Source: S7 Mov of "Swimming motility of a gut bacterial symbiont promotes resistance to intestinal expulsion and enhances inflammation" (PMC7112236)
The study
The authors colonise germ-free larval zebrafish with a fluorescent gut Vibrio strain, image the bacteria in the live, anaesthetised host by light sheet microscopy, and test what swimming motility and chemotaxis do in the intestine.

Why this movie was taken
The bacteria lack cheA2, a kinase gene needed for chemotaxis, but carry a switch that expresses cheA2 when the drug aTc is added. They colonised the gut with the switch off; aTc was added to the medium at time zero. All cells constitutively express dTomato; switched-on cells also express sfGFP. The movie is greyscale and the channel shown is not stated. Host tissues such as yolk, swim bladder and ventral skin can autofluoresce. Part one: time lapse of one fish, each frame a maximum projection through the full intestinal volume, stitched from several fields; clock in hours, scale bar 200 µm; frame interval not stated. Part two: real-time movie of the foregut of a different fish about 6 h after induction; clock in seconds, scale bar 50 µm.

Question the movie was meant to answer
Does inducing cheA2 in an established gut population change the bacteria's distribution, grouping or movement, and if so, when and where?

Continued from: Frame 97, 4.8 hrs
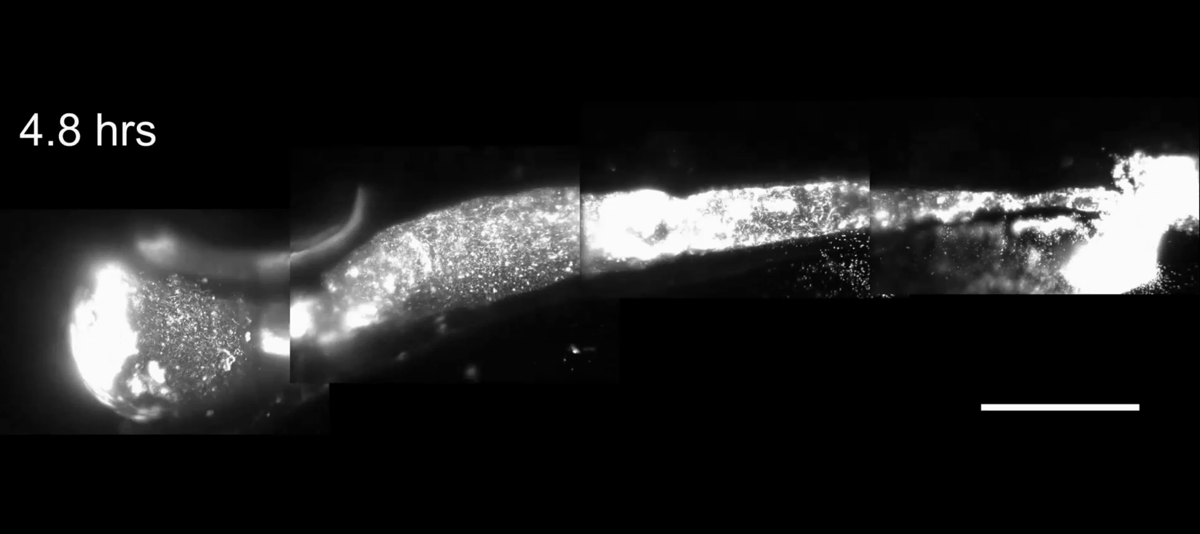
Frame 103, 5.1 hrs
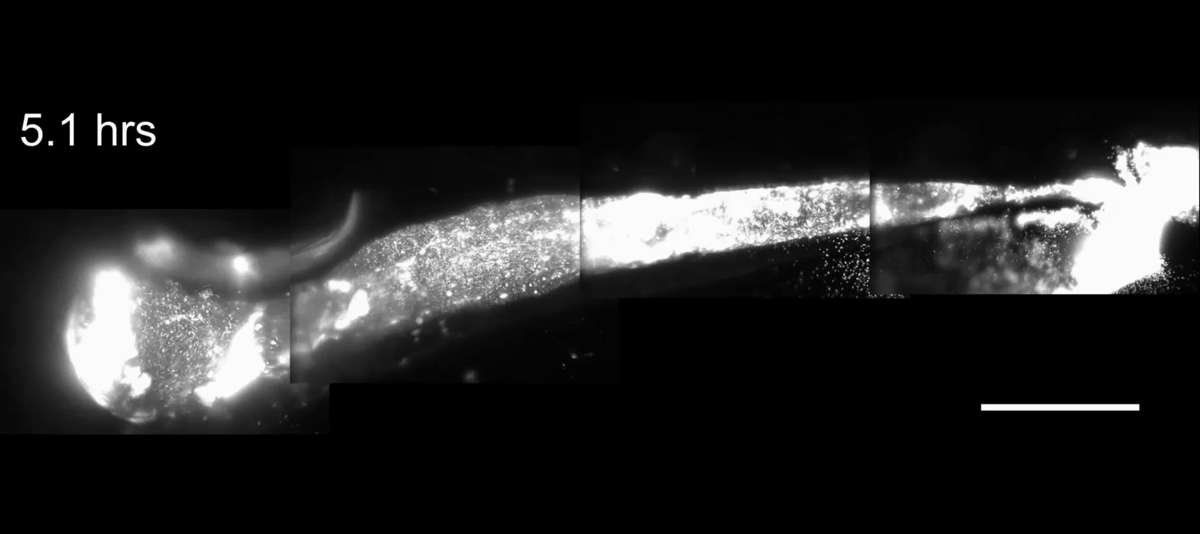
The gut has probably pushed aggregates out of the constricted neck and into the bulb. The bright clumps held there at 4.8 hours are gone, and a saturated wedge about 140 µm long now lies roughly 65 µm further forward, across the bulb's lower rear. Its sudden appearance as a coherent mass suggests headward flow and merging, since growth is too slow, though its source cannot be traced directly.

Separate cells persist between this wedge and the bulb's bright front, so clumped and dispersed bacteria now coexist there. The small clump beside the front's lower end has joined it, and the front itself has changed shape, further favouring bacteria over fixed autofluorescence.

Behind the neck, the fine population keeps its forward limit and shows more short, curved traces, consistent with swimming but not proof of it. The midgut plug's granular rear has filled in again, so the loosening I described at 4.8 hours was temporary, and restored chemotaxis has not yet dissolved aggregates gut-wide.

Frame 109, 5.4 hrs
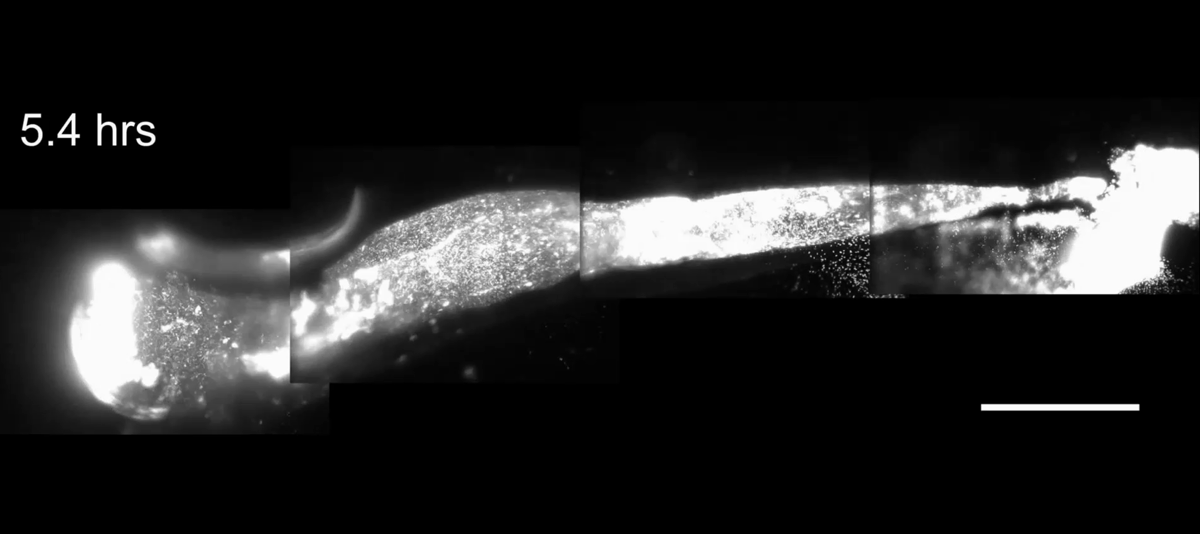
The gut has probably drawn the bulb's aggregates back tailward, undoing the headward delivery I described at 5.1 hours. The saturated wedge is gone from the bulb's lower rear; a smaller clump lies roughly 50 µm further tailward, and a branching cluster of aggregates now occupies the taper behind it. Flow probably stretched and broke the wedge, although the pieces cannot be matched and clumps already in the taper contribute. The midgut plug's head end also retreats by roughly 40 µm, which fits tailward transport by the wall.

The fine population behaves differently. Dense short, curved traces fill the swollen segment behind the bulb and reach slightly further headward along its upper side, as swimming cells might, though a relaxing wall could also let them spread. A bright lengthwise band through them suggests drawn-out aggregate.

The bulb keeps its bright front and separate cells, somewhat sparser toward the rear. Aggregates thus still come and go with gut movement at 5.4 hours, while dispersed cells persist.

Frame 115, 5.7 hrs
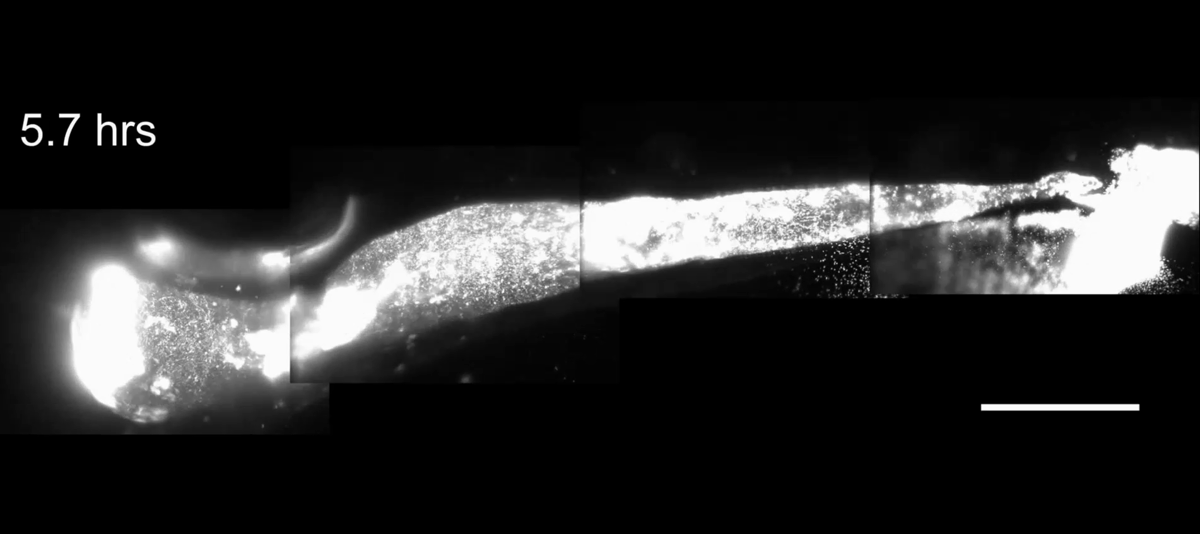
The gut has probably packed the taper's scattered aggregates back together while moving the midgut plug headward again. The branching cluster of 5.4 hours is now one saturated mass roughly 100 µm long, with a tail trailing into the swollen segment, and clumps ahead of it spread into the rear of the bulb. Growth is too slow to explain this, so squeezing by the wall is likely, with adhesion between cells perhaps helping. The plug's head end regains roughly 40 µm, reversing its last retreat, while its rear becomes granular, as it did temporarily at 4.8 hours.

In the swollen segment, fine cells still reach both walls, but the centre is brighter and patchier, perhaps from drawn-out aggregate or incoming cells. The bulb keeps its separate cells and bright front. Nearly six hours after aTc, dispersed and aggregated bacteria therefore still coexist, and gut movement remains a sufficient explanation for the largest changes.

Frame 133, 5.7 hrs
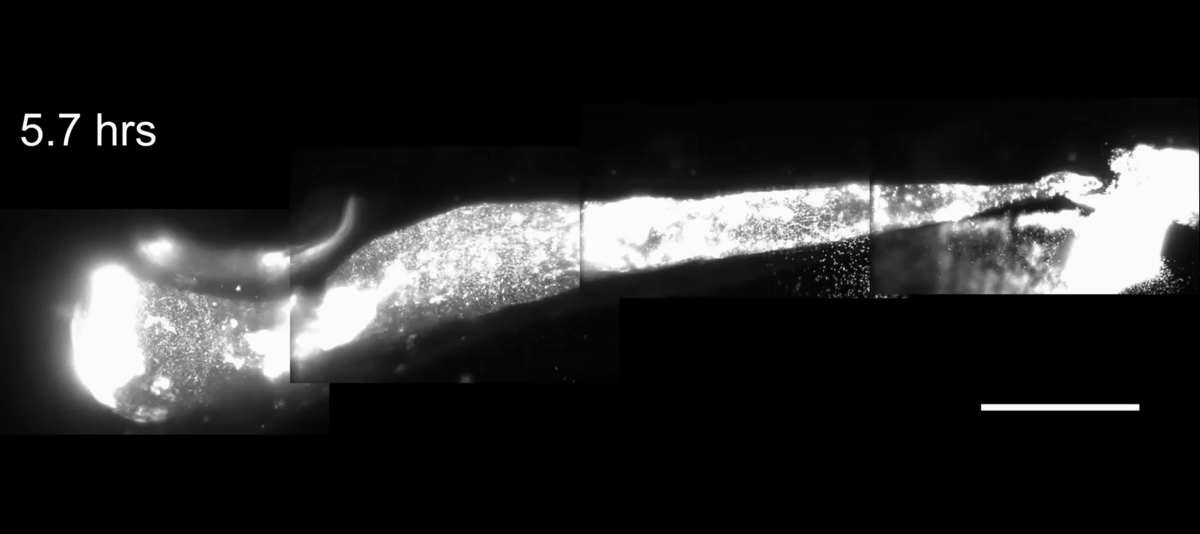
The gut and its bacteria show no change here: the clock stays at 5.7 hours and every clump and resolvable cell keeps its place, so this is the same time point held on screen. The stillness therefore says nothing about whether cells are swimming or the gut wall has stopped contracting.

As the state reached 5.7 hours after aTc, the population extends further headward than at time zero. The largest lasting change is at the very front of the bulb, where a weakly bright, unsaturated patch has become a saturated mass of about 10,000 µm². Separate cells occupy the bulb behind it and dense fine cells fill the next segment, where the bulb had only haze and scattered points. Aggregates persist behind the bulb and in the midgut, and a large bacterial mass lies at the vent, beyond the gut tube. This fits a foregut shift and partial dispersal by restored chemotaxis, but gut flow and growth over several hours could contribute, and unswitched Δche fish in the same study can also hold a front mass and separate bulb cells. Real-time imaging of the foregut could show whether cells swim individually, though swimming alone would not prove chemotaxis.

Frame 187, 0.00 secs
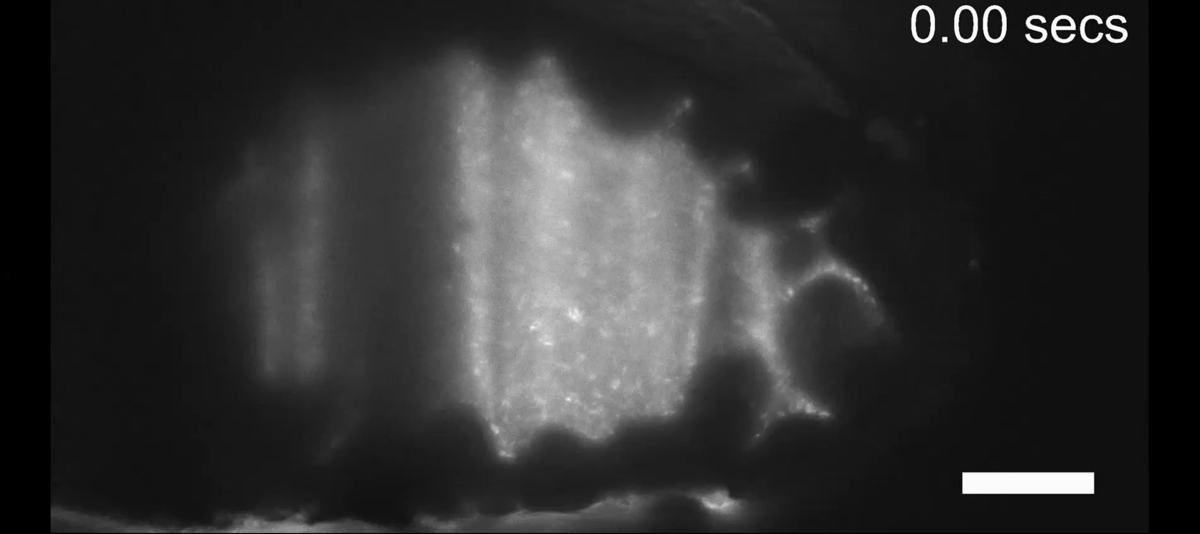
The foregut of this second fish, about 6 hours after aTc, holds a dense and largely unclumped bacterial population. Even haze speckled with small bright points, probably individual cells or small groups, fills a lumen roughly 150 µm deep, with no saturated aggregates like those in the first fish. The scalloped dark borders are probably folds of the gut wall. Bacteria follow these folds closely, entering clefts at the narrower end and outlining a rounded, dark structure, perhaps a fold of tissue. The straight dark bands crossing the lumen are probably shadows in the light sheet, so they need not mark bacteria-free zones.

Such a dispersed foregut population is compatible with restored chemotaxis but does not single it out: in the same study, an unswitched Δche foregut also holds dispersed cells, whereas a Δmot foregut is full of bright clumps. This is also a different animal with no pre-induction view, and real-time imaging probably samples a single plane, so its density cannot be compared directly with the earlier projections. Whether the cells are swimming must come from the following seconds.

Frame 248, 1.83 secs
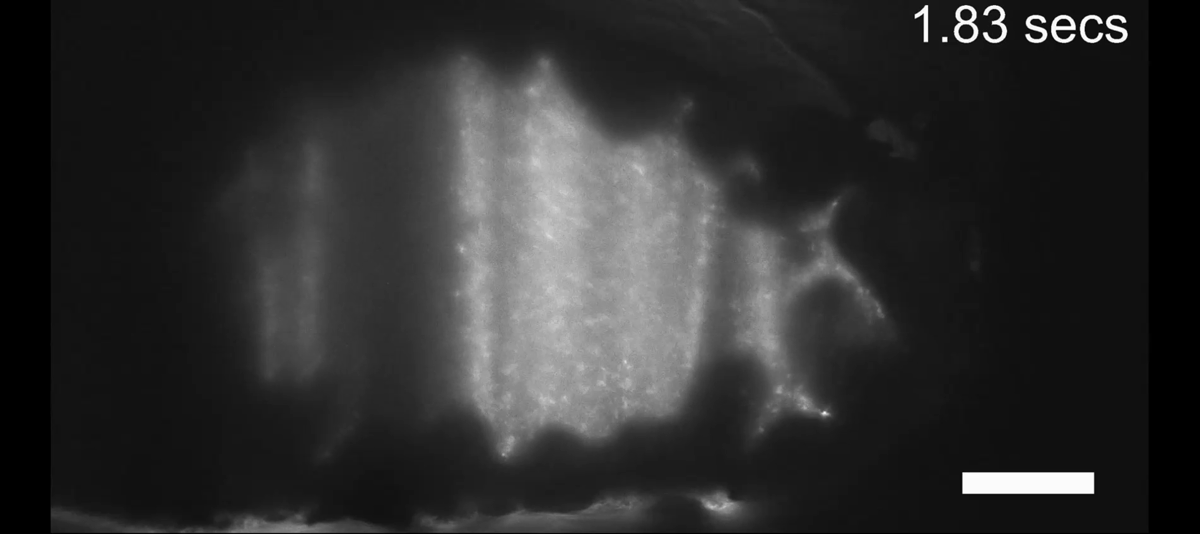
The bacteria in this foregut are very probably swimming individually. Within 0.3 seconds nearly every bright point in the lumen is replaced by a new arrangement, while the skin nearby stays nearly unchanged, and the brightest cluster, in the lumen's lower half, has dispersed by about 0.6 seconds. The main gut wall outline stays put throughout. Diffusion would move a cell-sized particle only about half a micrometre in 0.3 seconds, whereas zebrafish gut Vibrio swim at about 34 µm/s on average (PMC13229379). A contraction or bulk flow should carry neighbouring points together, and no shared direction is found. In the same study, non-swimming Δmot clumps keep their arrangement over 0.3 seconds, which makes local mixing by the gut a weak alternative.

At the narrower end, the film of bacteria over the rounded structure changes from a smooth arch to a straighter, peaked line by 0.9 seconds, probably as the tissue fold shifts slightly. The dark bands stay fixed while cells move around them, supporting shadows.

This shows a motile, dispersed population six hours after aTc. Unswitched Δche cells in the same study's foregut also rearrange on this timescale, so swimming here does not show that steering has been restored.

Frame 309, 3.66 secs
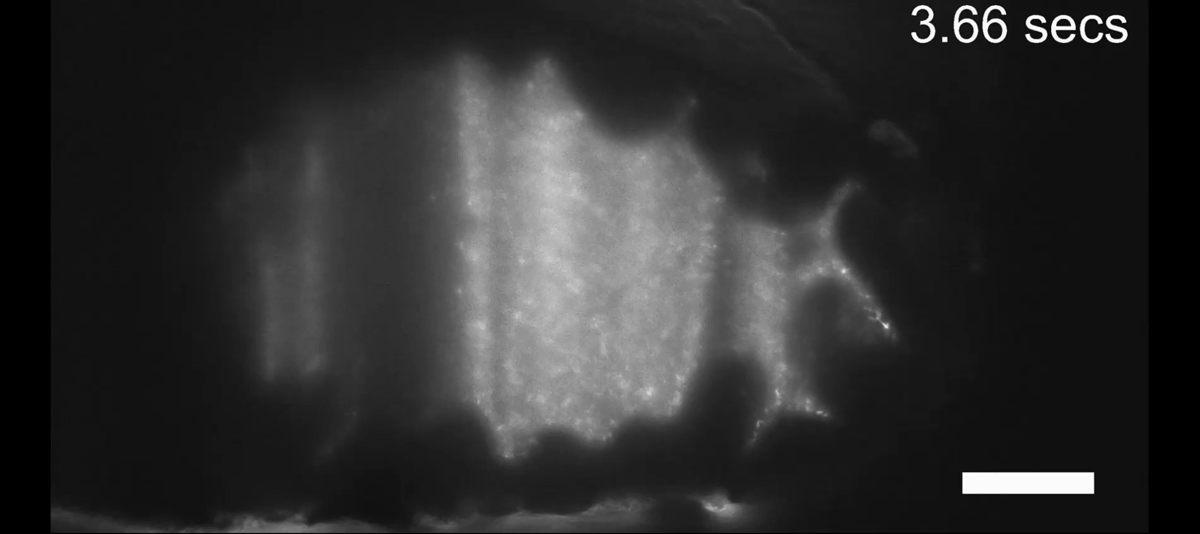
The bacteria keep swimming without settling into clumps, so the activity I described in the first two seconds is sustained. Bright points throughout the lumen are rearranged every 0.3 seconds. A loose group that gathers in its lower half at 2.76 seconds is gone by 3.06 seconds, so it was probably cells crossing paths rather than sticking together. The haze stays similarly dense throughout, which argues against a strong one-way current.

Bacteria in the narrow clefts also change position, and bright points remain common there and along the lower wall. Swimming cells of other bacteria often linger near surfaces, so this need not mean attachment or attraction to the host.

The gut wall shifts only slightly: near the narrower end, the upper cleft opens and its film of bacteria lengthens. Such small movement is unlikely to drive the lumen-wide reshuffling, which strengthens the case for swimming. Without an uninduced comparison, restored steering remains an inference.

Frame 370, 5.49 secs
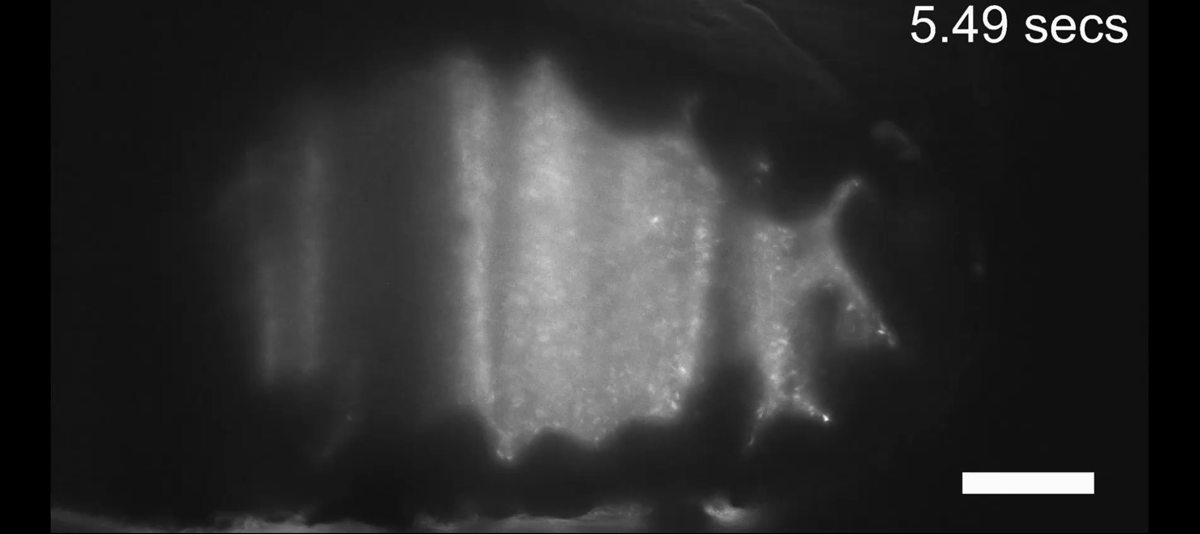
The bacteria keep swimming, and they now also bring out a shift in the gut wall at the narrower end of this foregut. Points along the lumen edge and in the clefts change position at every 0.3-second step. Short streaks pointing in different directions appear among them, as expected of cells moving individually rather than being carried by one current.

The rounded tissue fold looks narrower by 5.49 seconds, and haze with bright points now shows beside it where its film of bacteria had been a thin line. The wall has probably moved or tilted, bringing a bacteria-filled space into the light sheet. A small bright spot in the dark tissue above comes and goes, perhaps cells in a pocket of the folded wall.

Fewer distinct points are resolved across the wider lumen, but the haze remains and one shadow band has deepened, so altered focus or illumination is likelier than cells leaving. No lasting clumps form, and steering still cannot be separated from swimming alone.

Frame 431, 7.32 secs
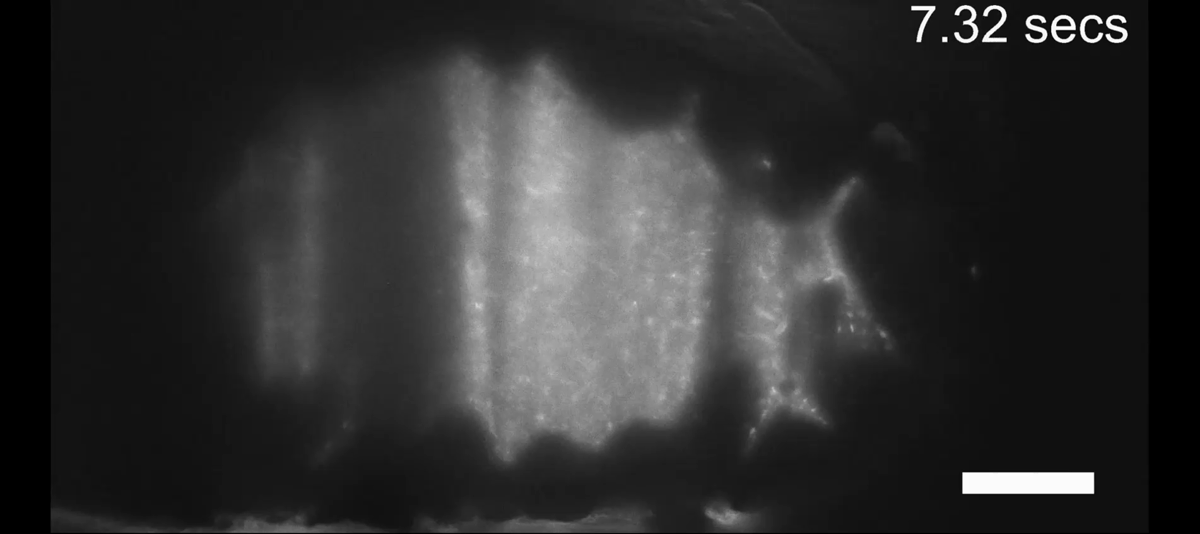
The bacteria go on swimming while the gut wall is almost still, so cell movement here does not depend on an obvious contraction. The lumen outline and its folds hold their positions to within a few micrometres, yet the bright points are rearranged at each 0.3-second step. Near the narrower end, cells appear as streaks, some curved and up to roughly 5 to 10 µm long, at 6.09, 7.02 and 7.32 seconds. Typical Vibrio cells are shorter, so these are probably swimmers blurred during exposure, although cells lying end to end could look similar. Their differing orientations again argue against one shared current.

Distinct points are again visible across the wider lumen by 7.32 seconds, which supports focus or illumination, not cell loss, for their earlier scarcity. The spot in the tissue above the lumen changes shape but keeps its place, consistent with cells confined in a fold. No lasting clump forms; chemotactic steering remains untested.

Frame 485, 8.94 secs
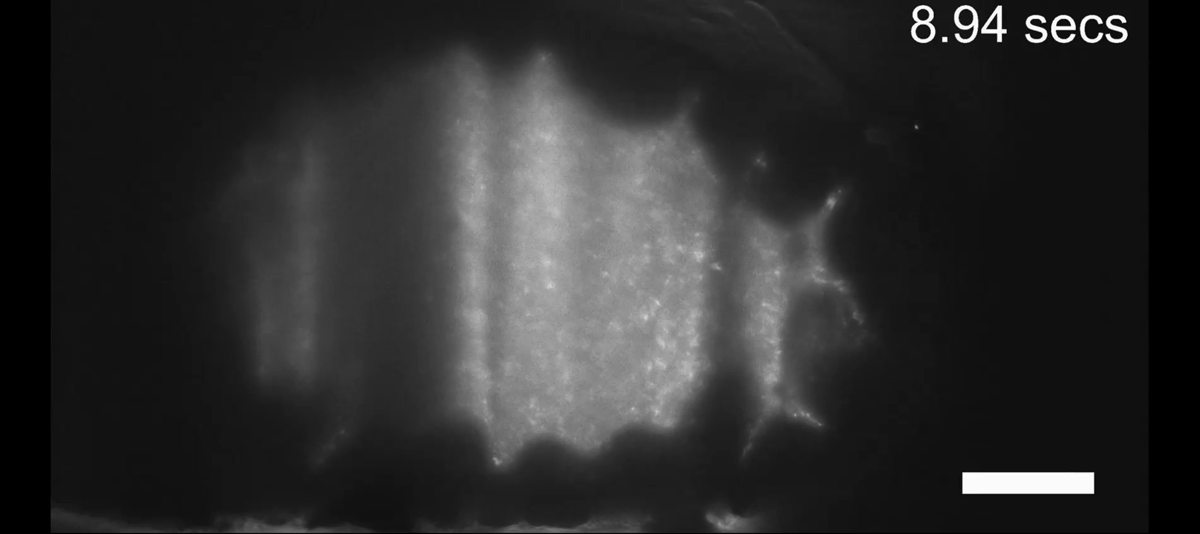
The gut wall at the narrower end is moving again, probably starting a small contraction, while the bacteria go on swimming. The upper cleft tip and the film's far end shift roughly 6 to 10 µm toward the wider lumen, slowly at first and mostly after about 8.1 seconds. The rounded fold broadens, and its film bends back into an arch as at the start of this sequence, so the wall may be rocking back and forth.

Bright points are still rearranged at every step, including before the wall moves much. From 8.4 seconds, more of them stand out in the wider lumen on the side facing the narrow end. Wall movement could have swept cells there or brought them into focus, so this is not evidence of directed accumulation.

No lasting clump forms over nearly nine seconds. This fish therefore shows a dispersed, motile foregut population through a wall movement. Because an unswitched Δche foregut in the same study is also dispersed and motile, these seconds cannot by themselves separate restored steering from swimming the mutant already had.

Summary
The larval gut wall moves and packs its contents, while bacteria persist by growing, swimming and resisting expulsion. In other bacteria, CheA lets swimmers steer by controlling flagellar reversals. At 0.0 hrs the first fish's population was mainly clumped where the bulb tapers into the midgut, with few resolvable cells and only a weak patch at the bulb's front. That patch grew in place throughout, its saturated part reaching about 950 µm² at 2.4 hrs, 3,400 µm² at 3.0 hrs and over 10,000 µm² at 5.7 hrs. Separate cells, some leaving winding traces, appeared in the bulb by 1.2 to 1.5 hrs, fluctuated, then persisted from 3.9 hrs. Fine cells filled the segment behind the bulb by 2.4 to 3.6 hrs. Aggregates were repeatedly displaced, probably by wall contractions: a foregut constriction at 4.5 hrs had relaxed by 4.8 hrs, and a clump entered the bulb at 5.1 hrs and was gone by 5.4 hrs. The midgut plug persisted to 5.7 hrs. Bacteria amassed at the vent from 1.8 hrs. In the second fish, about 6 hours after aTc, dispersed foregut bacteria rearranged every 0.3 seconds for nearly nine seconds, very probably by swimming.

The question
The movie answers this partly. Distribution changed: the population gained a growing mass at the bulb's front and separate cells in the bulb and the segment behind it; compare 0.0 hrs with 3.0 and 4.8 hrs. The change began within 1 to 2 hours, accelerated at the front from 2.7 to 3.0 hrs and was sustained in the bulb from 3.9 hrs. Grouping changed regionally, because midgut aggregates persisted and the front itself is too dense to resolve. Movement is shown clearly only in the second fish, at 0.00 to 8.94 secs, with no view before induction. Unswitched Δche fish in the same study can also show a bulb-front mass, separate bulb cells and foregut cells rearranging within 0.3 seconds, so none of these features alone is a signature of restored steering; the evidence is their gain after aTc in one fish. Growth, gut flow and existing motility remain alternatives, and if sfGFP is the channel shown, reporter switch-on could also make cells appear. Restored chemotaxis fits but is not demonstrated.

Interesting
1. The hindgut column extended headward from the vent between 2.7 and 3.6 hrs without the midgut plug shrinking. Expelled bacteria may re-enter, making expulsion partly reversible; a zebrafish gut Vibrio is known to damage and widen the vent (PMC11708011), which might ease entry. Confidence is moderate to low. Test by placing differently coloured bacteria or inert beads at the vent while imaging wall movement and vent width.

2. The bulb's front mass enlarged at every step and stayed in place while aggregates elsewhere moved. Wild-type Vibrio forms a dense motile mass in the same place, so bacteria are very likely, and it could be a sheltered or attractive niche near the gut entrance. An unswitched Δche fish also formed one, so steering may not be required to build it. Why it holds is a guess. Test by comparing its growth and cell motion in induced, uninduced and non-motile strains, with both channels.

3. In the second fish, bacteria occupied narrow wall clefts throughout, including during wall movement at 8.94 secs. Folds could be refuges from flow; E. coli also accumulates in the folds of larval zebrafish gut (PMC10998401). Occupancy is clear, but refuge is speculative. Test by tracking cells in three dimensions and comparing residence times in clefts and open lumen, with and without cheA2.

